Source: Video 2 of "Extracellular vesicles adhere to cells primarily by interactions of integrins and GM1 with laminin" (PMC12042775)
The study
The authors use single-particle tracking and super-resolution imaging to study how extracellular vesicles shed by tumour cells attach to recipient cells, and to which extracellular matrix components.

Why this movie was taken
It is an enlarged view of one vesicle on a living MRC-5 cell (human fetal lung fibroblast), imaged at the apical surface by oblique illumination. Green: one small vesicle from PC3 prostate cancer cells, carrying CD63-Halo7 labelled with TMR, added 30 min before. Magenta: laminin, labelled with antibodies carrying a blinking dye and reconstructed by dSTORM. Each laminin image pools 1,002 raw frames (about 5 s) in a sliding window moved by 6 frames; each vesicle image averages 6 raw frames (about 30 ms). Single merged panel, 1.5 x 1.5 µm, real-time replay, 33 frames/s; no clock printed. The file begins with a title card.

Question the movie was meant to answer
Where is the vesicle relative to the laminin structures, and how does this change over time?

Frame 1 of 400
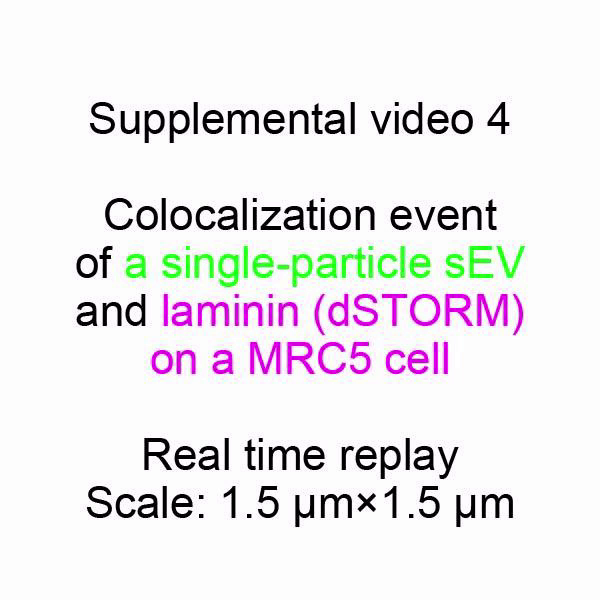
The system is a meeting between a tumour-derived vesicle and the matrix on a living fibroblast. PC3 cells release small extracellular vesicles, and those carrying CD63 measure about 70 nm across in related work (PMC11903687). CD63, a tetraspanin in the vesicle membrane, carries the Halo tag that reports this one. MRC-5 fibroblasts hold extracellular matrix on their surface. Laminin, one component, is a large heterotrimer that binds integrins and dystroglycan and can self-assemble. In related work, the integrins α6β1 and α6β4 are implicated in binding of PC3 vesicles to laminin (PMC13276562), so a vesicle could dock on laminin rather than directly on the plasma membrane.

The experiment tests this through position and motion. A free vesicle of this size would diffuse out of a 1.5 µm field in a fraction of a second, so lingering there would imply attachment. Staying with laminin would favour laminin as the anchor, though a nearby receptor or another matrix protein could also hold it. Each laminin image pools about 5 s, against 30 ms for the vesicle, so fast laminin movements will be blurred and blinking can alter its apparent shape.

This frame is only the title card. It announces a colocalization event, but shows neither vesicle nor laminin, so their starting arrangement is still unknown.

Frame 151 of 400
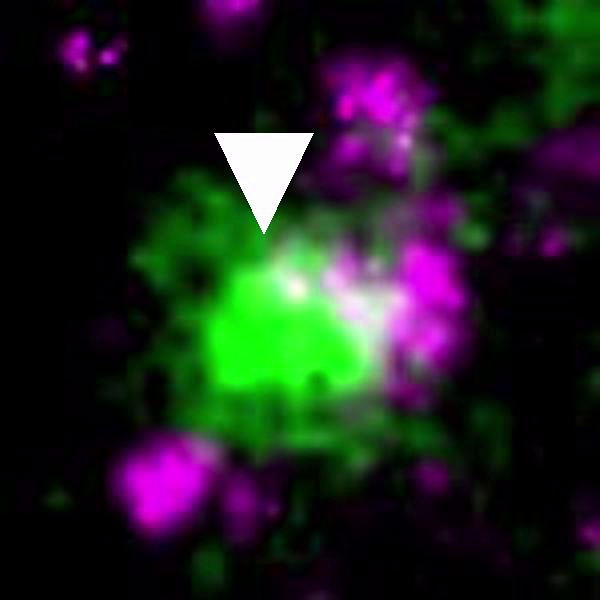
The vesicle is sitting on the fibroblast's apical surface at the edge of a laminin cluster, close enough that its CD63 signal overlaps laminin along one flank, including a small spot near the arrowhead. Most of the CD63 signal, however, lies over a laminin-poor gap. The CD63 spot is several hundred nanometres wide because diffraction spreads it, so only its centre marks the vesicle. That centre lies some 40–60 nm outside the displayed laminin edge and roughly 100 nm from the middle of the small spot. Contact is plausible for a vesicle about 70 nm across, but the overlap alone does not prove it. The arrowhead has the colour that a companion movie's legend gives to vesicles "localized alone", so the authors probably do not yet count this one as near laminin.

The fibroblast displays laminin as separate patches, up to a few hundred nanometres across, rather than the continuous sheet known from basement membranes. These could act as scattered docking sites, perhaps through integrins on the vesicle. Sparse antibody labelling could also break up a more continuous network, and the same group draws each dye blink several times wider than its localization error (PMC13276562), which enlarges patches. With one view of the pair so far, stable binding cannot yet be told from a passing encounter.

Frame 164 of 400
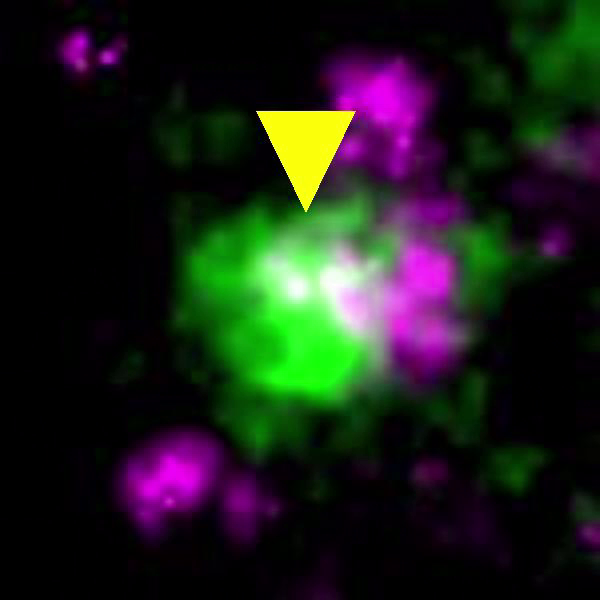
The vesicle stays beside the same laminin patches for about 0.4 s and edges slightly closer to them, which suggests it is tethered rather than passing by. A free vesicle of this size in water would typically travel a micrometre or more in that time, yet its CD63 centre scatters by only tens of nanometres. Cell-surface crowding could also slow it, so attachment is likely but not proven.

Averaged over many 30 ms images, the CD63 centre shifts by about 30 nm toward the laminin, from some 30–40 nm outside the displayed edge to about 10 nm. The arrowhead changes colour at about 0.3 s, alongside this small approach. In a companion movie that colour marks vesicles within 100 nm of a laminin boundary, so the authors probably call colocalization from here. The step is barely larger than the position error of one image, so it is a small shift along the laminin edge, not a visible capture. The changing shape and brightness of the CD63 signal mostly reflect photon noise.

A second CD63 signal flickers at a far corner of the field, probably a neighbouring vesicle partly in view. The laminin patches keep their places, but successive reconstructions share over 90% of their raw frames, so this says little about laminin's own motion.

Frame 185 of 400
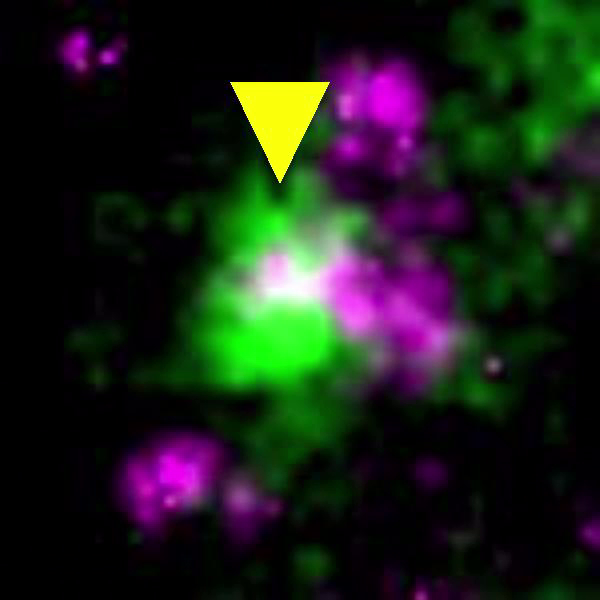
The vesicle stays held at this site for a further 0.6 s, about 1 s in all since the first view, which strengthens the case for a tether. Its CD63 centre drifts by about 30–40 nm, less than one vesicle diameter, slightly away from the larger flanking laminin patch, whose overlap with CD63 shrinks by the end. Overlap with the small laminin spot persists throughout, and the CD63 centre now falls inside the displayed laminin edge, so that spot looks the likelier anchor. A nearby receptor or another matrix protein could still be holding it.

The small spot and the edge of the flanking patch also join into a continuous laminin bridge, whose brightest point lies about 60 nm from the CD63 centre. Only about an eighth of the raw frames behind the laminin image have been replaced, so newly blinking antibodies could fill this gap without laminin moving or assembling.

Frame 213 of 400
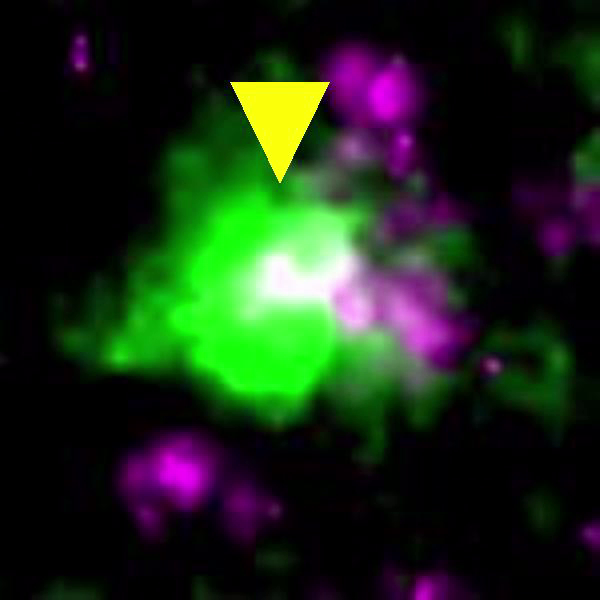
The vesicle settles over the tip of the laminin and remains held for a further 0.8 s, nearly 2 s in all, which fits a tether better than a brief collision. The drift away from the flanking patch proves lasting: averaged over many images, the CD63 centre ends some 50 nm farther along, nearly 200 nm from the solid part of that patch, and then holds there to within the 20–30 nm scatter of single images.

The small laminin spot and its bridge to the flanking patch persist throughout, forming an arm that reaches into the CD63 signal. The CD63 centre now lies on the arm's tip, within about 50 nm of bright laminin. So the vesicle has moved off the flanking patch while keeping its overlap with the arm, as it would if the arm, or something close to its tip, holds it.

Over a third of the raw laminin frames have been replaced since the first view, but the rest are shared, so one blinking burst could still keep the arm visible. It may be a genuine laminin strand on the fibroblast surface, though whether it was there from the start is unclear.

The CD63 spot brightens and dims repeatedly, ending broad and bright; photon noise or small height changes could explain this without vesicle growth or spreading.

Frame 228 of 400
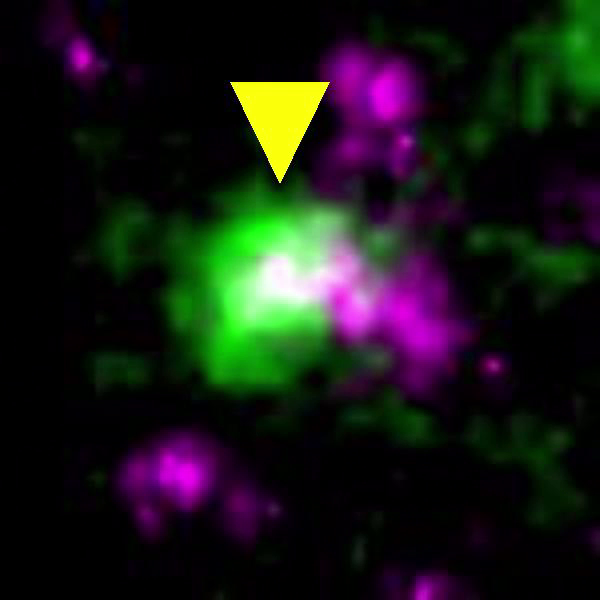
The vesicle stays tethered for another 0.45 s, about 2.3 s in all, with no sign of release or of travel along the laminin. Its average CD63 position is unchanged to within about 10 nm, and the apparent lean midway is no larger than the error of a single 30 ms image. The arm's tip stays inside the CD63 signal throughout, with bright laminin only about 30 nm from its centre. That is close enough for direct contact, given a vesicle radius of about 35–40 nm plus the length of laminin and antibodies, though a neighbouring molecule could still be the true anchor.

Nearly half of the raw laminin frames have now been replaced since the first view and the arm remains, but with half the pool shared this cannot yet rule out one lasting burst of blinks. An isolated laminin spot far from the vesicle does change shape, probably through blinking. The CD63 signal ends dimmer and more compact, but this is within its usual flicker, so it does not show loss of CD63 or uptake.

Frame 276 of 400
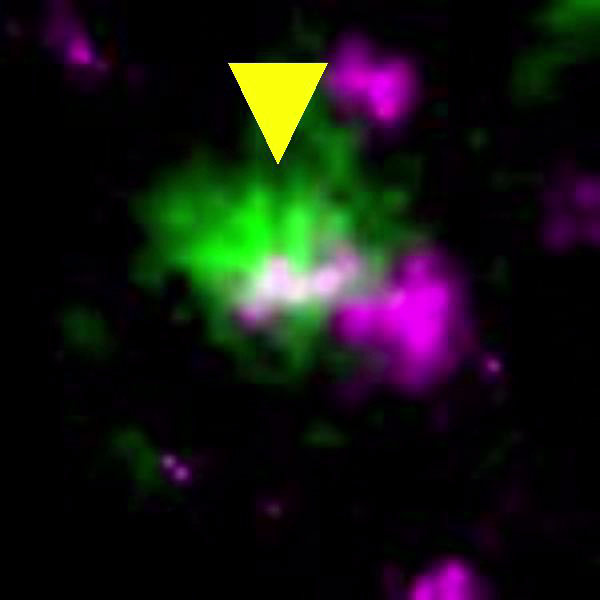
The vesicle crosses the laminin arm during this 1.5 s, about 3.8 s since the first view, without being released. At first its CD63 centre stays on one side of the arm's tip. Around 2.7–2.9 s it shifts by some 50–60 nm onto the arm's other side, and it stays there for the following second, still within about 30 nm of bright laminin. The shift is two to three times the error of a single image and lasts over 30 images, so it is a real displacement rather than flicker. The vesicle may be pivoting on a flexible link, or exchanging one bond for another along the arm. In the last few images CD63 dims and its centre appears another 30–50 nm farther over, but a few dim views do not establish detachment.

A separate laminin patch shrinks to two tiny spots within about 0.3 s midway, while the flanking patch brightens slightly. Such sudden loss most likely means that one burst of dye blinking has left the 5 s pool, rather than that the fibroblast has removed laminin. By the same logic, the arm's survival so far does not rule out a single burst there. New signal at the arm's tip suggests fresh labelling events, but not necessarily laminin growth.

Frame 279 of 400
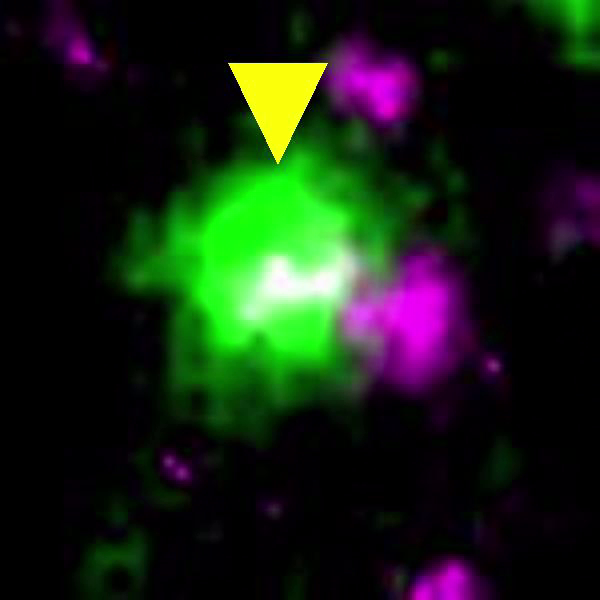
The vesicle is still tethered. Within about 0.1 s its CD63 signal recovers from the dim view and again surrounds the laminin arm, so that dimming was not the start of detachment. Recovery begins within one 30 ms step, and the CD63 centre ends about 50 nm nearer the arm, within about 50 nm of its brightest laminin. A vesicle swinging on a short, flexible link could return this fast. However, positions from single images scatter by 20–25 nm in each direction, and more when dim, so photon noise could produce most of this apparent swing.

The CD63 signal is now bright and broad, probably because more TMR photons were detected or the vesicle's height shifted slightly; a vesicle would not gain CD63 or swell this quickly. The laminin arm keeps its shape. It looks brighter only because CD63 overlaps it more, and with under 2% of its raw frames replaced, its stability adds no new evidence. Close overlap supports laminin as the anchor, without excluding a neighbouring molecule.

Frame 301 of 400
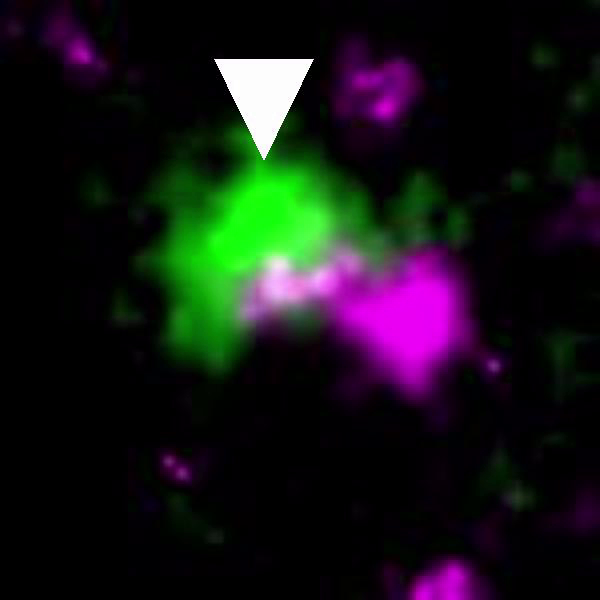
The vesicle moves off the laminin arm during this 0.7 s, reaching about 4.5 s after the first view, but it stays at the site. Averaged over many images, its CD63 centre shifts by about 50 nm, from lying on the arm to some 20–30 nm outside its displayed edge and roughly 95 nm from its brightest laminin. The shift is already present early in the interval and is held, continuing the same direction of crossing; the clear withdrawal from the arm's far side in the last image is partly a dim view. The CD63 halo still overlaps the arm because diffraction spreads it. The arrowhead returns to its first colour about 0.2 s before the end, so the authors probably stop calling colocalization here, on a small change in distance rather than visible separation.

A loosening bond, a longer stretch of the tether, or transfer to a neighbouring anchor could produce this; release is not seen.

The arm keeps its shape and place while the vesicle shifts, so the two are not moving together, although the 5 s pooling would hide quick arm movements. The flanking patch fills in and a separate patch fades to a ring, most likely through dye blinking rather than matrix remodelling.

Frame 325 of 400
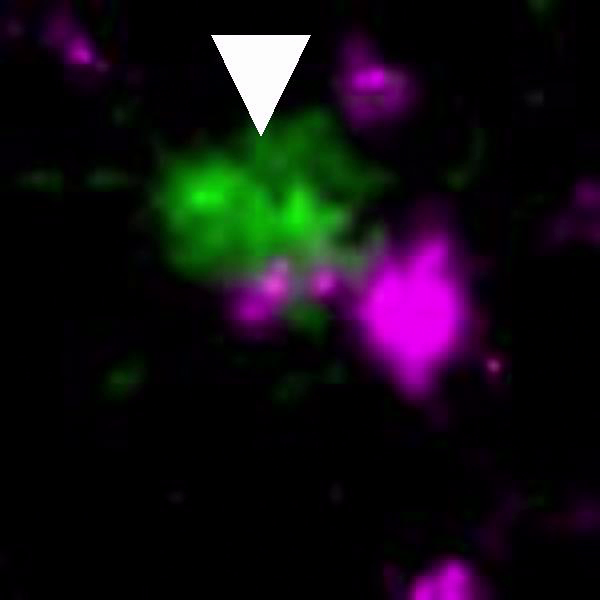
The vesicle keeps moving away from the laminin arm over another 0.7 s, about 5.3 s since the first view, yet it is still held near the site. Its CD63 centre shifts by a further 70 nm or so in the same direction as before, with no lasting return; where CD63 seems to spread back over the arm, the signal is brighter and broader but its centre stays off. By the end the centre lies about 100 nm beyond the arm's displayed edge and some 170 nm from its brightest spot. That is a stretch for direct contact with labelled laminin, so the link may have loosened or lengthened, or unlabelled laminin or another molecule may be holding the vesicle. Release into the medium is not seen. The final split, dim CD63 signal is probably photon noise, not vesicle division.

The arm breaks into separate spots, so lost overlap partly reflects laminin labelling, probably blinking rather than cleavage. However, the laminin pool now shares no raw frames with the first view. Fresh detections near the original small spot therefore support real laminin there, beyond a single dye burst. The flanking patch also stands where it first did, so the vesicle has moved relative to the laminin and the field has not simply drifted.

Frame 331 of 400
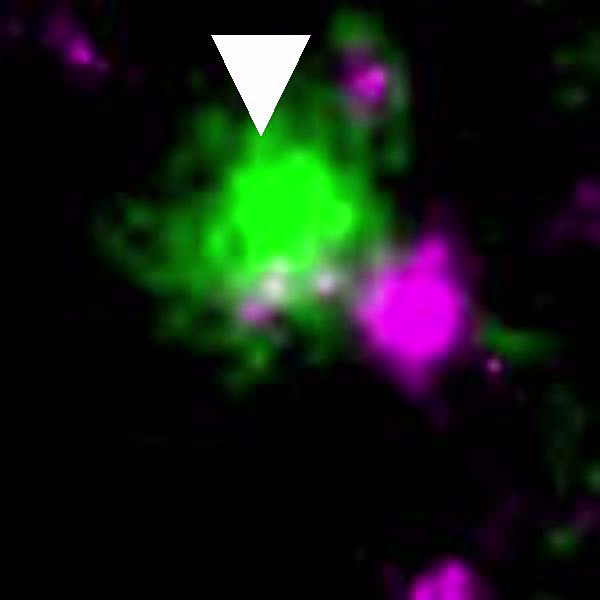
The vesicle stays held beside the laminin arm for another 0.2 s, about 5.5 s since the first view, and has neither left nor clearly rebound to the arm. Its split, dim CD63 signal is replaced within one 30 ms step by a single brighter spot, supporting photon noise rather than division. The CD63 centre then scatters by tens of nanometres, no more than the error of single images. On average it has stopped receding, about 110 nm from the arm's displayed edge and 160 nm from its brightest spot.

The arm's spots again lie inside the CD63 signal, but this overlap comes and goes between frames and mostly reflects a brighter, broader signal, not a closer vesicle. The authors' arrowhead also keeps its non-colocalized colour. Such a pause at a distance fits a longer or looser tether, or a neighbouring anchor such as unlabelled laminin or another surface molecule. The laminin spots hold their places, but under 4% of their raw frames are new.

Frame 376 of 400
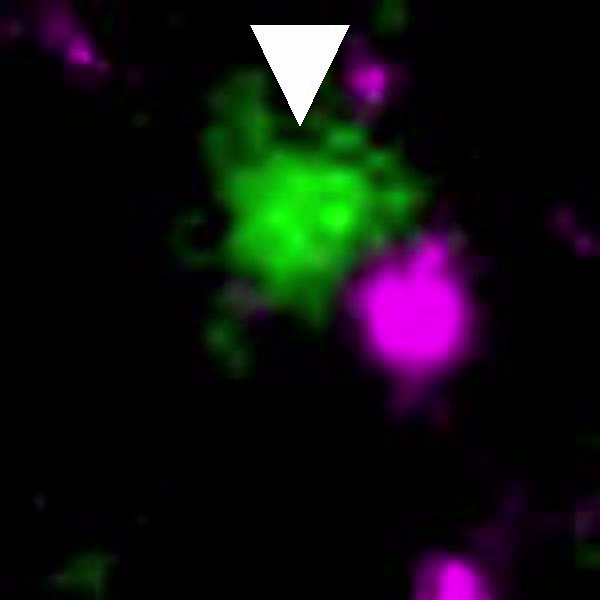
The vesicle remains near this site for another 1.4 s, about 6.8 s since the first view, but no laminin arm is visible now to account for the hold. Its CD63 signal briefly brightens and spreads over the arm's remains. The CD63 centre then shifts by some 80–90 nm, mostly toward the flanking patch's side, ending about 260 nm from the arm's last faint spot and still over 200 nm from the patch edge. That shift is slow, so this is not escape. But the vesicle is not fixed to one point either: since the first view it has crossed the arm and moved about 280 nm, at tens of nanometres per second. Stepwise exchange between neighbouring anchors, or slow movement of whatever it is attached to, could both do this.

The arm's spots fade within a few tenths of a second. About a quarter of the raw laminin frames were replaced in this interval, so old dye bursts leaving the pool can explain this without laminin detaching or being degraded. Lost overlap here therefore cannot show that a bond broke: unlabelled laminin, another surface molecule or a receptor may hold the vesicle. CD63 dims over the last third of a second, perhaps from TMR bleaching or a height change; uptake is not shown.

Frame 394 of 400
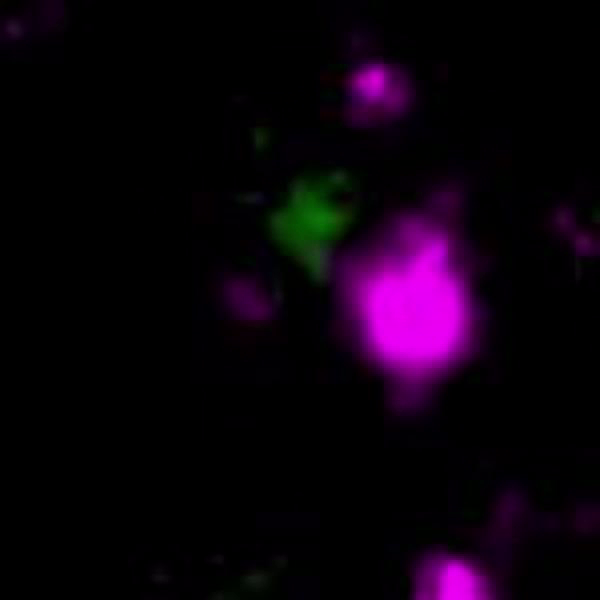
The vesicle's CD63 signal fades where it sits, over another 0.55 s and about 7.4 s since the first view, without any visible escape from the site. Most of the loss is progressive: CD63 falls to roughly a third of its starting level within the first 0.3 s, flickers there, and then sinks to a small, faint remnant. The remnant lies within some 30–50 nm of the earlier centre, and the arrowhead disappears, probably because the authors' track ends here.

Loss of the last working TMR dyes through bleaching explains this gradual, in-place dimming best. In a companion movie, other vesicles on a fibroblast also dim over seconds while keeping their positions. Release would more likely remove the signal within one or two 30 ms images, though a slow rise out of the illuminated layer is not excluded. CD63 loss or uptake would be surprising this fast.

The arm's last laminin spot persists about 250 nm from the CD63 centre. The flanking patch gains a faint fringe toward the vesicle, to within about 150 nm, probably from new dye blinks. Confinement therefore outlasted clear laminin overlap, leaving the final anchor unidentified.

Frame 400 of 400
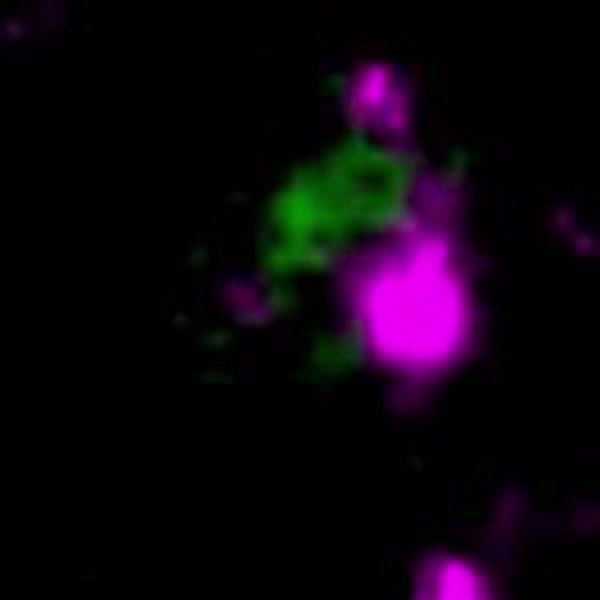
The vesicle's fate stays open as the movie ends: CD63 signal keeps returning at the same site for another 0.2 s, so the fade was not complete bleaching. It brightens within about 60 ms, nearly vanishes, then flares into scattered blobs before ending as an elongated spot within about 50 nm of its earlier centre. One or a few remaining TMR dyes blinking near the noise limit could explain this. The scattered flare may be noise or fast motion within one 30 ms image, not vesicle rupture. Without the authors' arrowhead, these last positions are weak evidence.

The final CD63 signal touches the flanking laminin patch, where a faint new strand links it to a neighbouring patch. Under 4% of raw frames are new, so fresh dye blinks explain this better than laminin assembly.

Overall, the vesicle lingered beside laminin for about 7.5 s. It first closed onto the laminin arm, then crossed it, and from about 4 s moved off it, pausing roughly 100 nm beyond its edge, some 280 nm in all over 7 s. This supports transient laminin association, with another anchor possible and release unproven.

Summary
A PC3-derived vesicle carrying CD63 stays on a fibroblast's surface beside patchy laminin for about 7.5 s, far longer than a free vesicle would remain in this field. Times run from the first view (frame 151). A laminin arm projects from a larger patch into the CD63 signal. The arrowhead takes the colour that the companion movie's legend gives to vesicles near laminin from about 0.3 s to 4.4 s. The vesicle closes onto the arm's tip within about 1 s and holds there until about 2.6 s. It then crosses to the arm's other side near 2.7–2.9 s.

From about 4 s it moves off the arm, and by 5 s it pauses about 100 nm beyond the arm's displayed edge. In all it travels about 280 nm across the arm in 7 s, slowly and mostly in one direction, while the flanking laminin patch stays in place. The arm's laminin signal breaks up and is gone by about 6 s, probably through blinking. CD63 fades progressively from about 6.5 s and flickers until the end, most likely through bleaching; release or a height change remains possible. In related work, integrins α6β1 and α6β4 are implicated in binding of PC3 vesicles to laminin (PMC13276562), a plausible link that was not imaged here.

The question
Largely answered for this vesicle. It starts 40–60 nm outside the displayed laminin edge (frame 151). It lies on the arm, within about 30–60 nm of bright laminin, for most of the next 3.5 s (frames 185, 228 and 279). It is 20–30 nm outside the edge at frame 301 and about 100 nm outside at frames 325 and 331. Association is therefore transient on a scale of seconds, and ends by a slow shift rather than an escape. Separation began while the arm was still bright, so blinking alone does not explain it; frames 376–400 are weaker because both signals fade. Proximity does not prove binding: CD63 is blurred by diffraction, laminin is pooled over 5 s, and chance overlap cannot be excluded from one vesicle. The companion movies help. Three of five marked vesicles start near laminin, against none of three with fibronectin and none of four with collagen I, though these numbers are small.

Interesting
1. The vesicle stays near the site after leaving the labelled laminin (frames 331–376). Unlabelled laminin, a receptor or another surface molecule could hold it; fibronectin is less likely, since tumour vesicles bind it little in related work (PMC13276562). The confinement is fairly sure, the second anchor a guess. Test by labelling laminin more densely, imaging other surface molecules alongside, and blocking vesicle integrins or depleting laminin.

2. The vesicle crosses the arm slowly, about 280 nm in 7 s with pauses, whereas two vesicles that start near laminin in the companion movie move by less than about 50 nm in 9 s. It may exchange bonds step by step, or be carried by a moving surface molecule. That it moved is fairly sure, the mechanism a guess; faster swings within 0.1 s cannot be told from the 20–25 nm position error. Test with brighter dyes, tracking of vesicle and receptor together, and vesicles fixed to glass as a measure of error.

3. The flanking laminin patch dims to roughly 60% by about 2.5 s and recovers by the end, while the arm fades. Because it only returns to its first brightness, uneven blinking explains it better than laminin accumulation; confidence in remodelling is low. Test with directly tagged laminin, with and without vesicles, and fixed cells as controls.

